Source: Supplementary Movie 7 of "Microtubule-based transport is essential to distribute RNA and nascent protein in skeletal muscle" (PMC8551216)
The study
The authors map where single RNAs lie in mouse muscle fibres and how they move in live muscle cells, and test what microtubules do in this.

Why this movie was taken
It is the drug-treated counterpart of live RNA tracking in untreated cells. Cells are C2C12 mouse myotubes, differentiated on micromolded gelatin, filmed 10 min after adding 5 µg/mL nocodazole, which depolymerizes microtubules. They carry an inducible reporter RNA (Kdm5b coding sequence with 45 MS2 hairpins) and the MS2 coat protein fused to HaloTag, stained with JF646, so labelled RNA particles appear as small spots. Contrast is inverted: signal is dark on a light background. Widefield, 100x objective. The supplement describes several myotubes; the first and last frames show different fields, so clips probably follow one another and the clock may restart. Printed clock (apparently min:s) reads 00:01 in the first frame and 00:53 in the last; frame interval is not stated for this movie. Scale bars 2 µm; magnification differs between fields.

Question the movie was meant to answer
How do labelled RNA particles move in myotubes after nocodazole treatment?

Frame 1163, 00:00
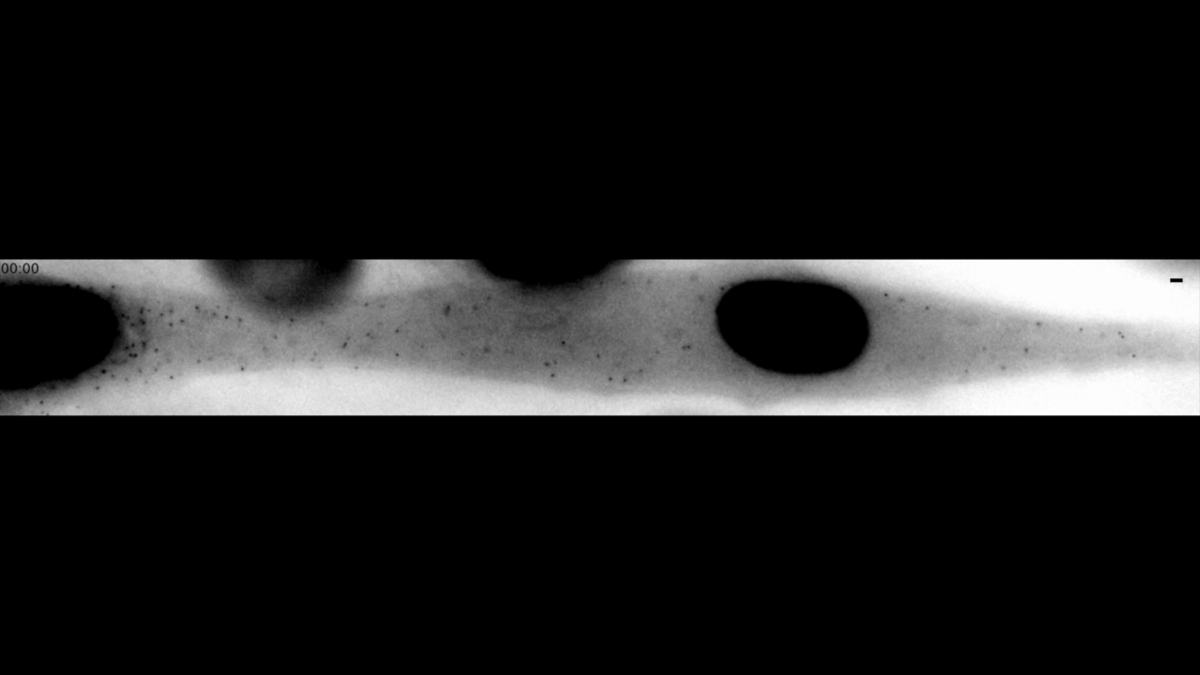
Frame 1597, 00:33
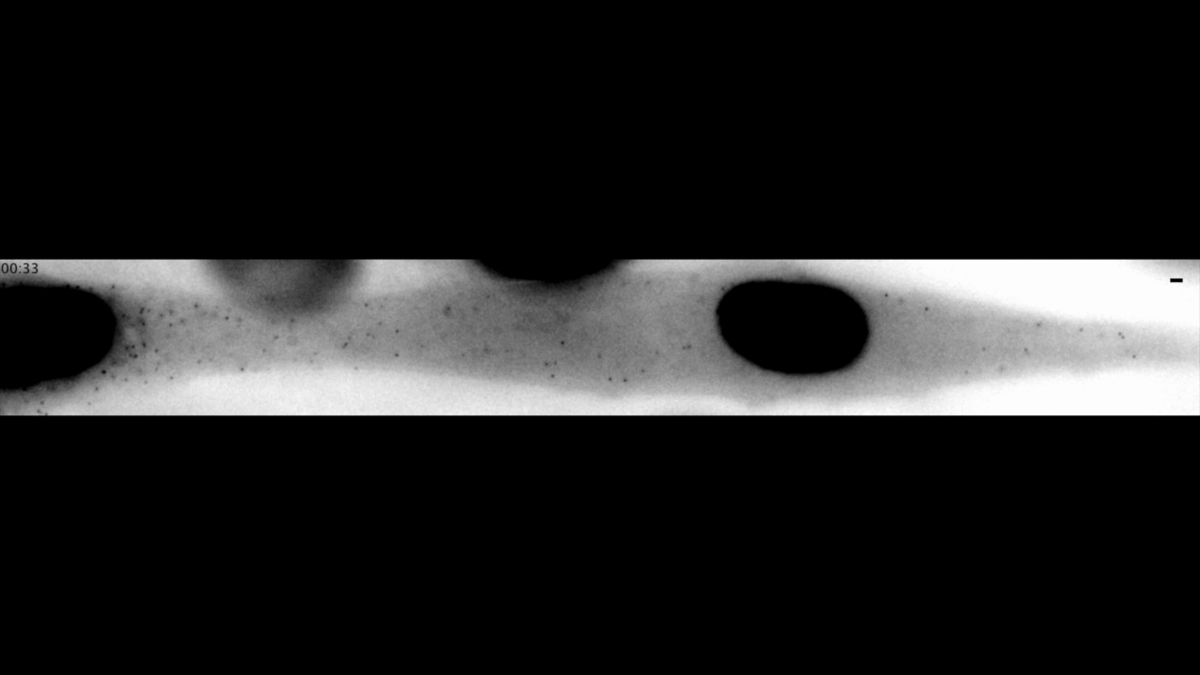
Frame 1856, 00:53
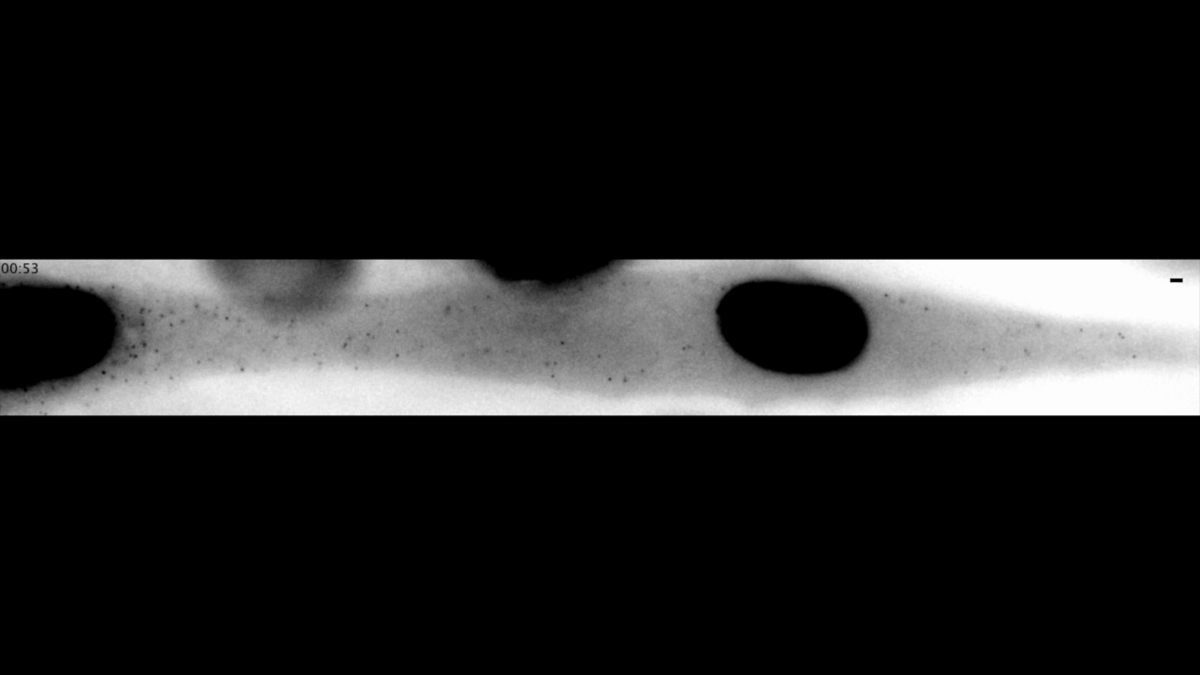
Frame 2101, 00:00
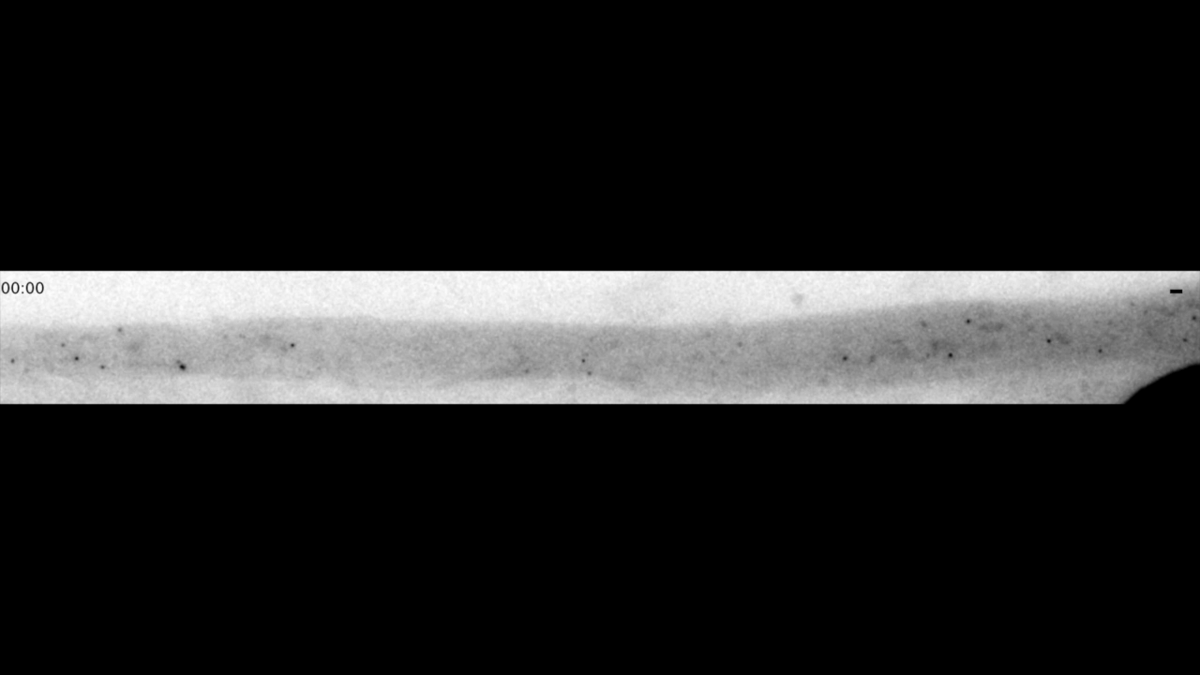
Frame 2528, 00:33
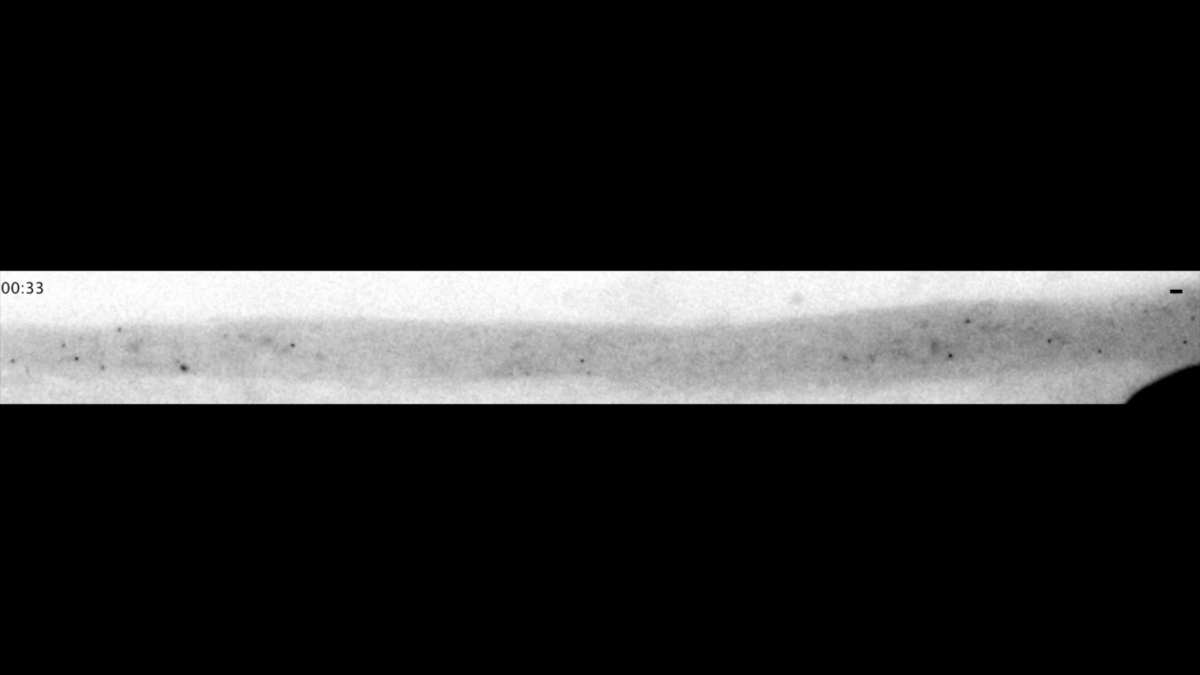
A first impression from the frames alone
One RNA pauses for about 45 s, then makes a short axial run despite nocodazole. Seen (frame-by-frame tracking in Note 5; the sheets alone do not resolve it): a particle at rest shifts about 1.4 µm along the cell axis between about 00:45 and 00:51, at up to about 0.5 µm/s, then stops, while its neighbour stays put. The pause-run-pause form and axial direction are unlike the other particles. Established: nocodazole spares part of the stable, detyrosinated microtubule pool. Inference: the RNA may have engaged a motor on a surviving track, or ridden an actin-driven or membrane carrier. A caged particle escaping into the next pocket is the dull alternative.

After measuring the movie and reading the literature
One RNA still makes a run after nocodazole
In muscle cells treated with a drug that dissolves microtubules, 1 of 156 tracked RNA particles sat nearly still for 45 seconds and then moved 1.4 micrometres along the cell in two bursts, although the paper says it saw no directed movement after the drug; what moved it is unknown.

In C2C12 myotubes, reporter RNAs mostly sit still and a few make directed runs, which the authors attribute to microtubules because they saw none after nocodazole. The first reader flagged one apparent exception. The movement is real in 1 of 156 tracks. Its cause is untested: the movie has no tubulin image and no actin inhibition, and too few steps for a directional test.

The particle lies at the lower edge of Myotube 2. For 45 s it jiggles within about 0.06-0.07 µm SD, with a slight creep across the cell. It then moves 0.55 µm along the cell, pauses for about 1.5 s, moves another 0.8 µm and stops. The net move is 1.37 µm, 12.5 degrees from the axis, with a peak of 0.97 µm/s over one frame interval. The signal leaves the old site, occupies an intermediate one and ends at a new one, so one spot is not fading as another appears. Field drift is at most 0.02 px, and other spots shift by 0.91 px or less against 8.5 px. Such spots are almost absent without the reporter.

It is rare. Directed tracks number 1/79, 0/17, 0/21 and 0/39 in the four nocodazole myotubes, against 36/602 in five untreated clips, or 8/295 in the two of matched duration. So directed motion is less frequent after the drug, in line with the paper's main conclusion, but 'not any instances' is too strong under the authors' crawling rule. The strict no-backtracking rule is not met (0.81 µm). At half sampling my tracker loses the event and reports one unidentified across-axis track instead. Fig. 8 and Methods show no nocodazole tracking.

The leading explanation, narrowly and by inference, is a short motor run on a microtubule that survived 10 min of drug. Resistant segments and detyrosinated polymer are reported in muscle, but vesicle movement stopped in the latter study, and control C2C12 cells lost all microtubules within 1 h. The close rival is two hops out of a local trap. RNP trapping has a similar width elsewhere, with smaller hops, and the only other abrupt move over 1 µm in this cell is oblique and undirected. So of two such moves one is axial, which gives no support for axial preference. An actin-based or cortical pull is also possible at the edge.

What remains is one exception to an absolute statement, in one cell. Tracking the raw data with tubulin co-imaged would settle it.

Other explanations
1) Release from a cage or tether, two hops into neighbouring pockets (about 38%). For: two bursts, tight confinement before, stillness after; a second abrupt move in the same cell is oblique and undirected; VSV RNPs show traps of the same width (0.06 µm) and hop between them. Against: those hops are about 0.17 µm, these are 0.55 and 0.8 µm, both the same way; apart from the two movers no Myotube 2 track exceeds 0.43 µm.
2) Actin/myosin motor, membrane carrier or local cortical contraction (about 17%). For: the particle is near the lower visible cell edge, and one neighbour shifted 0.15 µm at about the same time. Against: nearby spots did not move along the axis. Not tested with a drug.
3) One spot fading as another appears, drift or splice (about 2%). Against: occupied intermediate site and drift of 0.02 px or less. The amplitude rise at 1814-1821 is unexplained.
4) MCP-Halo aggregate rather than RNA (about 1%). Against: almost no such spots without reporter.

Axial direction discriminates weakly: by geometry about 30% of random directions meet the 2:1 rule, and an edge-parallel path is also axial.

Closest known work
PMC7326962 (VSV RNP hopping, opened), nearest by motion: RNPs trapped within 0.06 µm, hops of about 0.17 µm, and rare driven runs of about 1 µm at 0.75-1.05 µm/s. Differs: viral RNP, non-muscle cells; no nocodazole passage returned by my word search.
PMC8551216 (source, opened), nearest by system: directed classes in untreated myotubes; says none after nocodazole; resistant microtubules in fixed myofibres.
PMC10171867 (GLUT4 in muscle, opened): nocodazole lowers total polymer by about 90% and detyrosinated by about 50%; GLUT4 movement 'completely prevented'. Differs: vesicle cargo, 4 h.
PMC3279410 (C2C12 LKB1, opened): myotube microtubules are highly stabilized; control C2C12 cells lose all microtubules in 5 µM nocodazole for 1 h. No cargo motion.
PMC10939199 and PMC6139529: abstracts only.
LEFT AS NEW: one reporter mRNA in one nocodazole-treated myotube that passes the source's own crawling rule, in a movie described as having none.

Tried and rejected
Rejected: drift, splices, repeated frames; fade-and-appear; bulk flow; non-RNA spot; an effect in all nocodazole cells (0/77 in the other three clips).

Results that went against my reading or limit it:
- At half sampling (1.07 s, like control clips 2 and 3) the four clips give 157 tracks with no axial one and one across-axis ('dirY') track that I did not identify; the event's fast step exceeds the 0.6 µm link limit. The count of 1 depends on sampling.
- The fall against controls is smaller in the clips of matched duration: 8/295 (clips 2 and 3, 53 s) against 1/156, not tested statistically. The pooled 36/602 includes a 119 s and a 106 s clip, and a 32 s clip with 11/85.
- Fisher p = 0.003 for 1/156 v 36/602 treats tracks as independent; indicative only.
- 28 tracks along the cropped top edge of control clip 2 were dropped as an edge artefact.
- Controls were decoded more coarsely (0.76-2.5 s), so their fast runs are undercounted; scales and spot numbers also differ.

